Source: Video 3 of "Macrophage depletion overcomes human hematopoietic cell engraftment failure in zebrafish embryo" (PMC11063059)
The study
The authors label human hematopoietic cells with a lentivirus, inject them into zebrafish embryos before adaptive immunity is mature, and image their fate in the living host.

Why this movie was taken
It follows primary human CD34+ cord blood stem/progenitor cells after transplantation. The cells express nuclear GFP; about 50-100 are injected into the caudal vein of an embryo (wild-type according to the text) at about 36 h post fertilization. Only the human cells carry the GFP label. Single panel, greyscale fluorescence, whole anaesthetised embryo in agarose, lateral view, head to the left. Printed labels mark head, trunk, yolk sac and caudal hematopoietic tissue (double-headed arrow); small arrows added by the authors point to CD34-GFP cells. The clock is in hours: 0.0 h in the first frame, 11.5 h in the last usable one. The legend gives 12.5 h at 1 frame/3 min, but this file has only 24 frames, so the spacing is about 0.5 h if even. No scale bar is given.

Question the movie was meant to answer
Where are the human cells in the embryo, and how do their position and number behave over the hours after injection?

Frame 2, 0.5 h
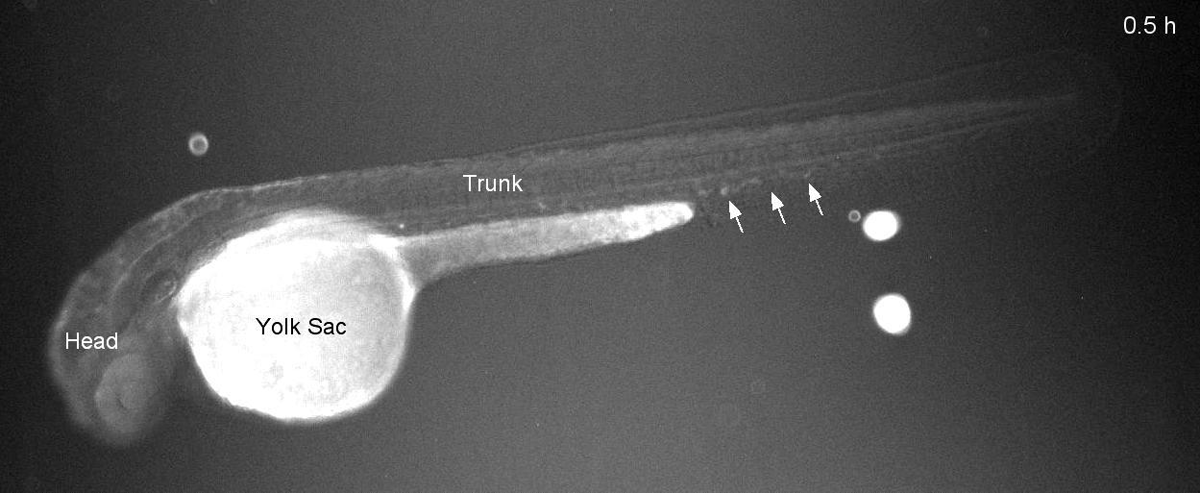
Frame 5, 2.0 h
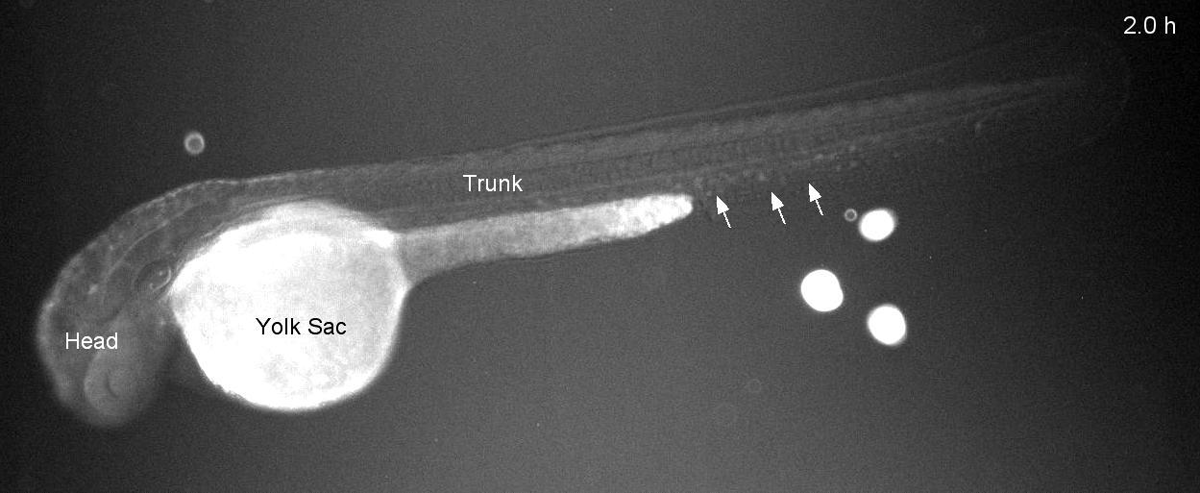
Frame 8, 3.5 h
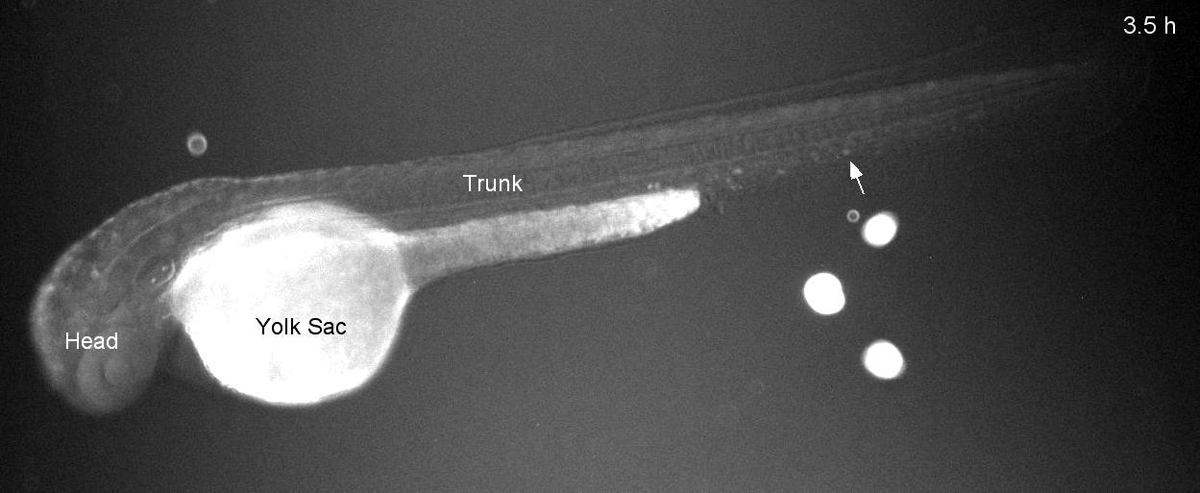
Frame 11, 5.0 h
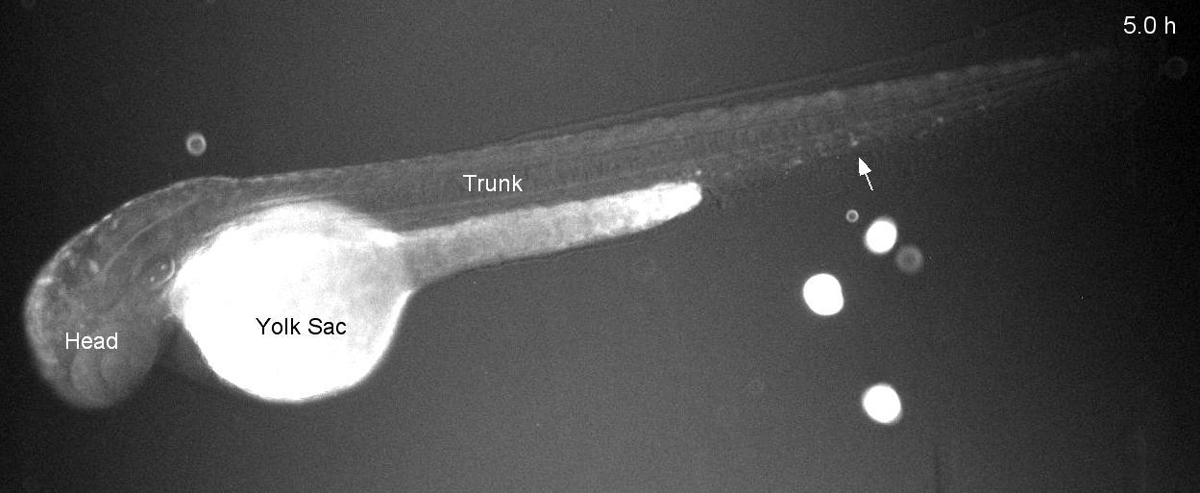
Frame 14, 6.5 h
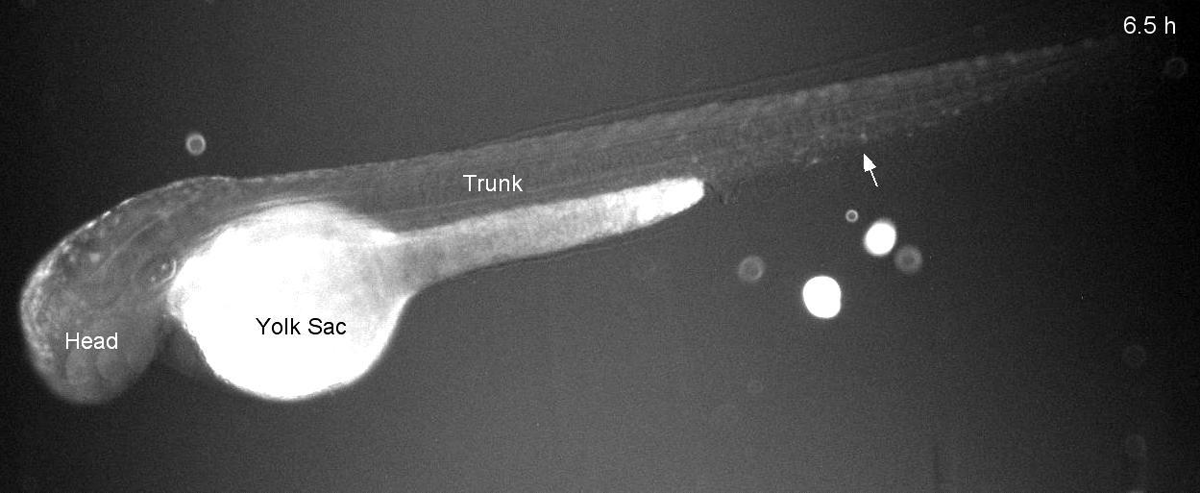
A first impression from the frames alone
Neighbouring candidate human cells creep in opposite directions along the same venous bed. Seen: between 3.5 and 5.0 h the front point moves roughly 0.1 mm headward, while a point deeper in the niche edges about 40 µm tailward beyond tail stretching (scaled to an assumed 3 mm embryo). Known: venous return runs headward and blood would cover such distances almost at once. Inference: simultaneous opposite, slow movements argue against one common drift and against passive carriage by one stream. Crawling on endothelium, local flow reversal or stagnation in the remodelling plexus, or transport by wandering host macrophages could each produce them. The background describes neither slow nor upstream movement of CD34+ cells. Half-hour steps mean each track could still be a relay of different cells.

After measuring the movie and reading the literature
Two putative human cells drift apart slowly
In the tail of one zebrafish embryo, two bright dots that are probably transplanted human blood cells moved slowly apart, one towards the head and one towards the tail, which tissue stretch cannot explain but ordinary crawling, sticking and slipping, or being carried by fish macrophages could.

The cause of this motion could not be tested: flow, vessel wall and macrophages are invisible in Video 3, and only half-hour frames survive. What follows concerns 2 points in 1 embryo.

The paper describes its CD34+ cells here as circulating. The first reader saw one point behind the yolk extension move headward while another, deeper in the niche, edged tailward. Both displacements are present. The embryo lengthens, so I expressed positions relative to the somites above the vein, which moved only 2-5 px between frames 8 and 11. Against them the front point went about 42 px headward after one still interval, and the middle point 13 px tailward in small monotonic steps. Their raw separation grew from 43 to 99 px. The authors' arrowed point stood still in frames 9-12, although it had itself shifted tailward earlier. Depending on scale, the displacements are 80-120 and 25-37 um.

Continuity is inferred. Shuffled frames never reproduced the headward line (0/150). The tailward line failed that test while the bright arrowed point inflated the null, but passed once it was masked: 0/200 for five frames, 5/200 for four. Across the whole movie it was 2/200 and 8/200. These tests followed sight of the tracks, and a relay of cells remains possible, mainly for the front point with its 11-20 px steps.

One common drift, and steady carriage of both by one stream, are unlikely. Passive motion is not excluded: a cell that sticks and slips downstream would make the headward track, and a slow or reversed channel the tailward one. Neither point is arrowed in these frames, and similar dots multiply elsewhere later, so human identity is also inferred.

Other movies favour the ordinary reading, for Jurkat cells only. In Video 2, after tissue correction, one cell moved about 16 um headward in 45 min and a neighbour about 9 um the other way, though mostly in one jump; a third stayed put. In Video 5, unregistered, cells near macrophages shift unequally. CD34+ cells meet and enter macrophages by 2 h.

The source shows Jurkat movement (Fig. 2I) but no CD34+ tracks or directions. Elsewhere leukemia cells reposition in this tissue over hours, and human neutrophils in vitro crawl equally with and against flow.

Verdict: a real but small displacement pattern, most likely arrested cells repositioning independently. It mildly qualifies the word 'circulating'. The original 3-min frames and vessel and macrophage markers would settle it.

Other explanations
1. Relay of different cells (about 20%, mainly the front point). For: steps of 11-20 px, other points come and go. Against: shuffles 0/150 front and 0/200 mid 5-frame line, matched brightness; post-hoc choice weakens both.
2. Tissue stretch or drift (below 3%): tissue moves +2 to +5 px; arrowed point static. Local shear between somites and vein is not fully excluded for the +13 px track.
3. Passive movement by flow. Steady carriage of both by one stream is below 5%; but stop-and-go slipping downstream could fully explain the front point, and a reversed or stagnant channel the mid one. Flow direction was not imaged.
4. Fish autofluorescence or pigment-lineage cells (about 7-10%): similar dots multiply on head and ventral tail later, and neither tracked point is arrowed in these frames.
5. Macrophage transport: inside the best family. Fig. 4 and Video 6 show contact and uptake at 2 h. In Video 5 (unregistered) one Jurkat cell beside a macrophage shifts 152 to 132 px while others go 77 to 86 and 162 to 170.

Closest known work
Nearest opened: PMC11063059 (source): Jurkat migration in the CHT and CD34+ uptake by macrophages; it gives no CD34+ tracks or directions.
PMC11364250 (opened, passages): human leukemia cells home to the zebrafish CHT, change position, and stay with macrophages over 10 h; differs in cell type; no opposed tracks in the passages read.
PMC10503216 (opened, passages): human neutrophils on endothelium in vitro crawl 50% against and 50% with flow; differs in cell type and setting.
PMC10818244 (opened, passages): motility and CHT accumulation of MOLM-13 cells; no directions found in passages read.
PMC5608703 (opened, passages): human CD34+ cells homing in mice; zebrafish used only for a drug screen.
PMC5054008 (opening only): red cell motion in the caudal vein plexus.
Source ref. 41 (CD34+ homing to the CHT) was not opened.
Left as new: two slow tracks of opposite direction for CD34+ candidates in one embryo.

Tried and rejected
Drift or stretch: tested and rejected. First shuffle test crashed, second was contaminated by yolk and arrow pixels; redone with masking. Automatic front centroids in f11-13 hit the yolk edge and were discarded. The mid line failed the shuffle while the arrowed point was included. Slow headward lines elsewhere: not significant. Video 2 phase correlation gave a false -14 px jump; replaced by block matching. Extending the front past f11 or the mid before f8 was not accepted as shown. Title and abstract searches found no opposed CD34+ tracks, a limited search.

